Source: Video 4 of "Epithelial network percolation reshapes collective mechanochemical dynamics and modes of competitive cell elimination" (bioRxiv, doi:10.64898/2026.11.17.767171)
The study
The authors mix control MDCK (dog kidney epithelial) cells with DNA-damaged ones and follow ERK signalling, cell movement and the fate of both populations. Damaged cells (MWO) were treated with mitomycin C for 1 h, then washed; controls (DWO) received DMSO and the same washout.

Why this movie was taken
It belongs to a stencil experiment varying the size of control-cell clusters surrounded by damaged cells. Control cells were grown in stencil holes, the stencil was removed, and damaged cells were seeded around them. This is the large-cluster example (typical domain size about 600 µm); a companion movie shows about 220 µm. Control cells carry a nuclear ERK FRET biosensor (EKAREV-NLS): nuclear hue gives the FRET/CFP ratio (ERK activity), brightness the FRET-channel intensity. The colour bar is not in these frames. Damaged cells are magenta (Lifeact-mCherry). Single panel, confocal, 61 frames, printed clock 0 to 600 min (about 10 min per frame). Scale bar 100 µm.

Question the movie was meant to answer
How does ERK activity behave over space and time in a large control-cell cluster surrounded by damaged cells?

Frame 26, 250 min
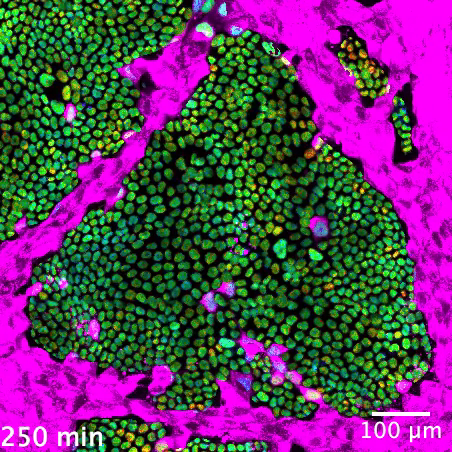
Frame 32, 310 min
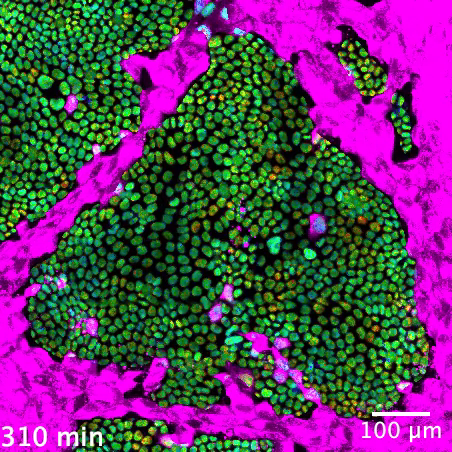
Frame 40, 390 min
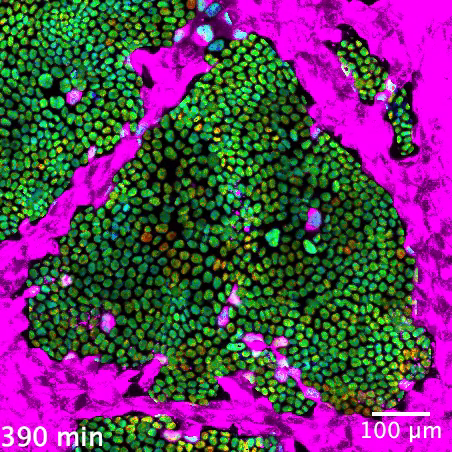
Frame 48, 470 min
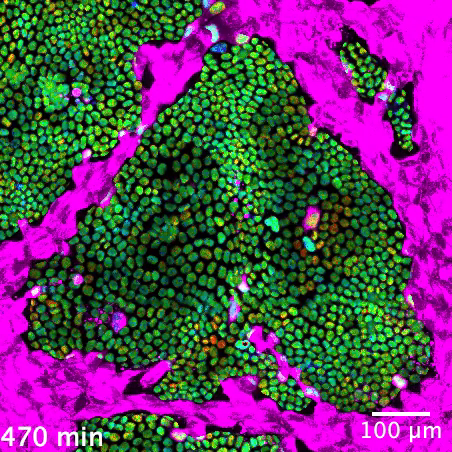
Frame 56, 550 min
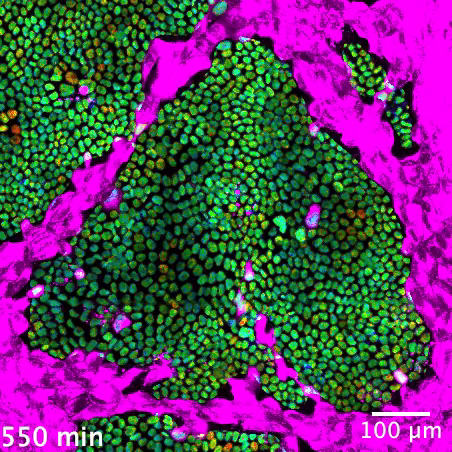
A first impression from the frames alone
A damaged cell's collapse coincides with a near-synchronous ERK burst around it, and one adjoining large nucleus fires earlier. Frames: at 360 min at least one large control nucleus touching the damaged cell reads high while that cell still looks intact. At 400-410 min control nuclei within about 50 µm read high almost together as the damaged cell shrinks. By 420 min they are low and mCherry fragments are scattered there. This is the clearest link in the movie between one damaged cell and control-cell ERK. It looks more synchronous than the usual 2-3 µm/min relay, which suggests a diffusible or mechanical trigger rather than cell-by-cell passage. Established: apoptotic cells trigger radial ERK waves in other epithelia (cited in the notes). Inference: the 360 min pulse could be an early warning, or an unrelated spontaneous pulse. Ten-minute sampling could hide a fast radial wave.

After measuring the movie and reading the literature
Dying damaged cell sends out ERK ring
In one event, when a single DNA-damaged cell suddenly shrank inside a healthy sheet, all nine measured healthy neighbours switched on the signalling protein ERK within the same 10 minutes, part of the next ring followed, and the signal then faded, resembling the known waves around dying cells.

Healthy epithelia answer a dying cell with a pulse of ERK in its neighbours. Does one damaged cell in the neighbouring control domain do this, is the response unusually synchronous, and did a large nucleus warn of it?

What speaks against a link comes first. This is one event. Eight other local bursts in the movie are as strong or stronger, and none surrounds a visible damaged-cell collapse; one sits beside a deforming control nucleus. Three shrinking damaged cells in Video 1 show no full ring, only 3/9, 3/9 and 2/9 active neighbours, near the 5-6% chance level for each 3/9. The tests of cause, a caspase marker, inhibitors and 1-minute imaging, cannot be run here.

The burst itself is real. The damaged cell held about 490 um2 to 390 min, then fell to 291 um2 at 400 min and stayed small, with fragments. Active control nuclei 10-40 um away went 0/9, 9/9, 3/11, 0/11 over frames 40-43. The 40-65 um shell went 0/27, 1/26, 8/29, 1/24. Beyond 65 um there was little change. Random sites match such a ring in 0.07-0.2% of cases, and no other of 399 object-frames around tracked damaged objects does.

So it was not synchronous over 50 um. The second shell followed one frame later, roughly 2.5 um/min, compatible with the 2-3 um/min relay the first reader quotes. This spread is not special: 38-59% of strong bursts also move outward. The first ring could still have fired at once, within the 10-minute frame.

The early-warning idea is not supported. The large nucleus did pulse at 360 min, but two or more active nuclei within 50 um occur in a quarter of frames at other damaged cells and at random sites.

The paper reports the general link: neighbour ERK rises about 10 minutes before rounding (n=20, Fig 6F-I), and it contrasts this with apoptosis-induced waves. Its example, Video 12, is a sheet-wide wave, perhaps with a local addition. The stencil figures, 2 and S2, do not treat this event. The nearest opened paper, PMC9499537, shows longer and faster radial waves from extruding apoptotic colon cells.

Verdict: one real, local, brief ERK ring timed to one collapse, of a kind already known. Seen: timing, counts and two-step spread. Untested: death, direction of cause and mechanism. What is left as new is one case in this competition system.

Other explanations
(1) Chance meeting with a spontaneous local wave, about 0.2: such bursts exist (8 as strong) and this event was picked by eye; but exact site and frame match at 0.07-0.2% of random sites.
(2) Neighbour ERK first, driving squeezing (the paper's model, Fig 6F-I), about 0.15: 0/9 hot at frame 40, but a lead under 10 min is invisible. This would also be causal, in the other direction, and overlaps the 0.65.
(3) Synchronous diffusible or mechanical trigger over 50 um (first reader): disfavoured, about 0.1, because the 40-65 um shell is 1/26 when the inner ring is 9/9. A fast trigger acting on the first ring only stays possible.
(4) Colour, focus or bleed-through artefact, under 0.03: the second shell turns on after the first, and nuclei beyond 65 um stay near baseline.
(5) 360-min pulse as early warning, under 0.1: matches background.

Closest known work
NEAREST: PMC9499537 (passages opened): extruding apoptotic cells in human colon monolayers start radial ERK waves, about 4.7 um/min over about 450 um. Same: focal elimination, outward spread. Differs: cell type; far longer range (here about 65 um) and speed.
PMC11308913 (passages opened): radial apoptosis-induced ERK waves in MCF10A via MMP and EGFR; the same method was applied to collective events in MDCK. Differs: no DNA-damaged losers.
PMC7498266 (passages opened): ERK waves in MCF10A around oncogenic cells (ADAM17/EGFR) and after spontaneous cell death.
PMC8548211 (abstract only): EGFR ligands carry ERK waves during collective migration; no death trigger.
Gagliardi 2021 and Valon 2020: known only as cited; not opened.
LEFT AS NEW: one example at a mitomycin-damaged MDCK cell inside a healthy domain; no new mechanism.

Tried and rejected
Synchronous 50 um burst: rejected by shell counts. Early warning: rejected by background rates. Outward spread as a signature of death: rejected, since 38-59% of strong bursts also move outward. Collapse as the general source of bursts in this movie: rejected, 0 of 8 equal or stronger bursts had one. General response to collapse: automated search gave 2+6 candidates in Video 1 and 89 in Video 6 with no stacked change; it did recover the main event (-89 hue), but many candidates are edges, merges or shape changes, so the negative is weak. Hand-checked Video 1 cases used thresholds matched to this movie; their frames were set by eye. Three other candidates in the main movie: two were not collapses on viewing, one lies at the image edge. A hot arc 69-105 um west at frames 45-46 beside a bright blurred patch over the large nuclei may be a second event and was not counted.

